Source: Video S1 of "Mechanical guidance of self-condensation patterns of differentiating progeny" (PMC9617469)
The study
The authors make polyacrylamide hydrogels whose stiffness varies from place to place, coat them with a thin Matrigel layer, plate cells used for making liver organoids, and film how the cells arrange themselves over time.

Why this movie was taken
It is the single-cell-type case, human bone marrow-derived mesenchymal stem cells (MSCs) alone; other movies add endothelial cells and iPSC-derived hepatic cells. About 2 million cells were plated. The gel has a stiff circular centre (about 111 kPa, about 4 mm across) surrounded by a soft region (about 4.5 kPa); the boundary is not drawn in the frames. Time-lapse fluorescence, one panel with a round field. Red is fluorescence from the cells; the label used for MSCs is not stated in the text available. A clock is printed in the frames, from 0 h to 36 h; the file has 6 frames, about 4 of them distinct. No scale bar is seen.

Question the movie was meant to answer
How does the distribution of MSCs on the patterned gel change over time, if at all, and does it differ between the stiff and soft regions?

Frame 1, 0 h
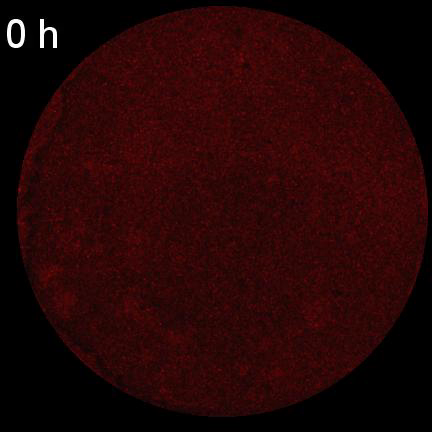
Mesenchymal stem cells have just been plated on a Matrigel-coated polyacrylamide gel with a stiff centre and a soft surround. They are expected to grip the Matrigel's laminin and collagen IV through integrins and pull on it with actomyosin. In other work, a stiff substrate resists that pull, so adhesions mature and cells spread, while on a soft one adhesions stay weak and cell-cell cohesion, largely through N-cadherin, can win. Single MSCs can also move toward stiffer ground, and in liver-bud cultures MSC contraction draws a mixed cell sheet into a compact mass. With no endothelial or hepatic cells present, this movie asks what MSCs do with the stiffness pattern by themselves.

At 0 h the cells show no response to it yet. Their fluorescence is fine-grained and nearly even across the field, as expected of a dense, freshly settled population, although single cells are not resolved and spreading cannot be judged. The middle is slightly dimmer and a few diffuse brighter patches lie near the margin, probably from uneven seeding or illumination. No step in density marks the stiff region, so later differences can be measured against a nearly uniform start.

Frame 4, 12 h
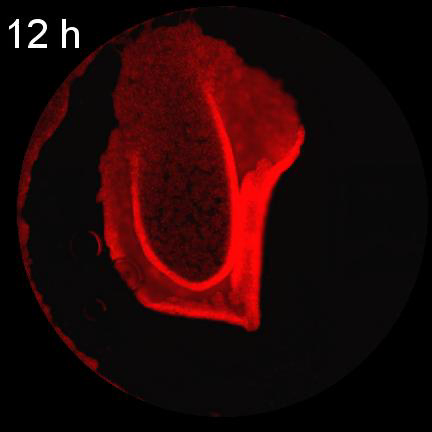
By 12 h the mesenchymal stem cells have pulled off most of the gel into one cohesive sheet, but a central tract has stayed where it was. The change came in stages. At 3 and 6 h the even layer broke into small clusters with gaps, equally in the middle and toward the edge, while cells kept almost in place, so local cohesion probably formed before any large movement. By 6 h the sheet was leaving its margin, packed densely behind one retreating edge, and cracks had cut off a ragged marginal remnant. Cells still covered about 90% of the field then, against about 40% at 12 h.

Between 6 and 12 h one edge withdrew by over a third of the field's width. If the field spans the whole pattern, that exceeds a millimetre, too fast for single MSCs crawling at tens of micrometres per hour. Actomyosin tension passed through cadherin junctions probably overcame weak adhesion to the soft surround, perhaps peeling some Matrigel too. Intense bands along the taut edges and in a U inside the sheet suggest piled or folded cells.

Within the U, the mottled layer keeps its 6 h pattern of cells and gaps and nearly its 6 h fluorescence. These cells were not drawn in with the rest and are probably firmly attached, perhaps to stiff gel. Their tract is elongated, off-centre and open at one end, so it does not clearly match the 4 mm circle.

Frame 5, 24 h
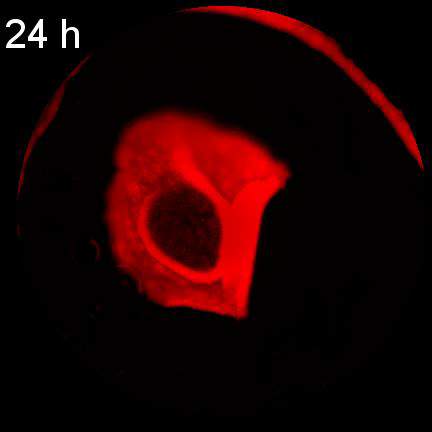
The mesenchymal stem cell sheet is still contracting, but unevenly. Its thin end has drawn back by roughly a fifth of the field's width, while the opposite end and both sides have moved little, so actomyosin tension is probably reeling in the weakly held part. The sheet's area has fallen by nearly 40% while fluorescence has risen across much of it, consistent with cells packing into a thicker tissue, unless display gain changed. The retracted edge is smooth and blurred, suggesting it has thickened or lifted out of focus.

The U has closed into a ring around a smaller, dim area, which is not a hole. The cells inside keep the same mottled pattern in the same place and about the same fluorescence as at 12 h, far above bare gel. This supports the idea of a thin layer that stays anchored while the dense rim advances over it or gathers in its outer cells. Whether stiff gel is what holds them is not shown.

Material at the field's margin has also changed. A new band lies along the far side, where cells were scarce at 12 h, and has probably moved in from outside the view. Part of the earlier remnant on the opposite side has gone from view.

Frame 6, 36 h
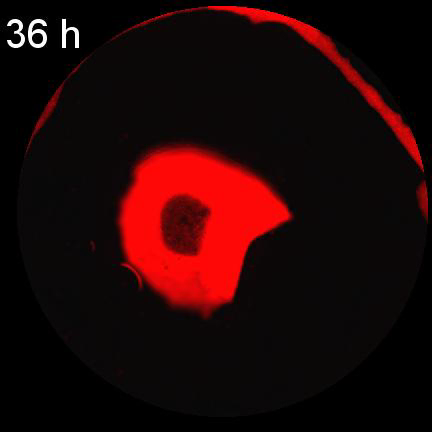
The mesenchymal stem cells are still condensing, but more slowly: the thin end draws in by under a tenth of the field's width, against about a fifth in the previous interval. The mass has lost roughly a quarter of its outline, and the thin central area has shrunk to under half its size as the dense rim closed over it. Its remaining mottling still matches that at 24 h, so a few cells probably remain anchored there while general compaction and tension along the rim push or pull the thick tissue inward. The inward curve of one flank has deepened while the two corners beside it have drawn closer by about a third. A shortening contractile edge or fold could do this; fixed attachment at both corners could not. Thickening is likely, but fluorescence is saturated and the background lifted, so brightness cannot measure it.

The marginal strip, already nearly straight, now has a little bare gel behind it and lies like a chord across the rim. It may be a contractile band held at its ends, though its anchorage is outside the view.

MSCs alone thus go from even coverage to one dense mass near the middle, enclosing a thin patch of cells that stayed put. The off-centre, irregular outline does not trace the stiff circle, so stiffness guidance remains possible but unproven here.

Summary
Mesenchymal stem cells (MSCs) alone collapsed from an even layer into one dense mass, behaving as a connected contractile tissue around a thin central patch that stayed in place. The probable mechanism, known from other work, is actomyosin tension passed between cells through cadherin junctions and opposed by integrin adhesion to Matrigel; MSC sheets elsewhere need ROCK activity to condense (PMC8470239). None of these molecules is labelled here. At 0 h the cells covered the field almost evenly. By 3 and 6 h they had drawn into small clusters with gaps, nearly in place, and at 6 h the sheet was leaving its margin but still covered about 90% of the field. The biggest rearrangement fell between 6 and 12 h, with no frame inside that interval: coverage dropped to about 40%, leaving an asymmetric sheet with dense, taut edges and a U-shaped band around a mottled thin layer. By 24 h the thin end had withdrawn by about a fifth of the field's width and the U had closed into a ring. By 36 h that end moved less than a tenth, the thin centre had shrunk to under half its area, and the mass was compact. The slowing suggests tension nearing balance with tissue resistance or remaining adhesion. Some cells stayed at the margin.

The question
Partly answered. Distribution clearly changes: near-uniform at 0 h, clustered but widespread at 6 h, a retracted sheet at 12 h and a smaller mass, slightly off the field's centre, at 24 and 36 h. The response also differs by place: peripheral cells are swept inward while a central patch keeps its pattern from 6 to 24 h and probably to 36 h. This fits weak holding by the soft surround and firm holding by the stiff centre. It does not prove it, because the boundary is undrawn, there is no scale bar or uniform-gel control, and the held patch is elongated rather than a clear circle. In one of the paper's two-label movies a similar thin, mottled area is rounder, about half the field wide, which strengthens the link to the circular pattern. Single-cell durotaxis is an unlikely main cause: on a shallow stiffness gradient MSC density was still uniform at 12 h and redistributed over days (PMC3016411). Stiffness-dependent anchoring is plausible, not demonstrated.

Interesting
First, the area inside the ring is not bare. Its mottled pattern persists in register while the rim closes, and its fluorescence stays near that of the early sheet, much brighter than gel just outside the mass. Scattered light alone would not preserve the pattern. Confidence is moderate to high to 24 h and lower at 36 h, when the patch is small; confocal sections with nuclear and paxillin staining would tell.

Second, the two corners flanking the inward-bowed edge approach each other, roughly halving their separation from 12 to 36 h. This weakens fixed adhesion to the gel as their cause and favours a shortening contractile edge or fold. Confidence is moderate; phospho-myosin staining, laser cutting of the edge or blebbistatin would test it.

Third, a strip appears by 24 h at a margin that was nearly empty at 12 h, while a remnant on the opposite side leaves the view. It may be tissue pulled in from outside the field, tethered at its ends, or marginal material that shifted. Confidence is low; wider, more frequent imaging would show its origin, and cutting one end would reveal tension.

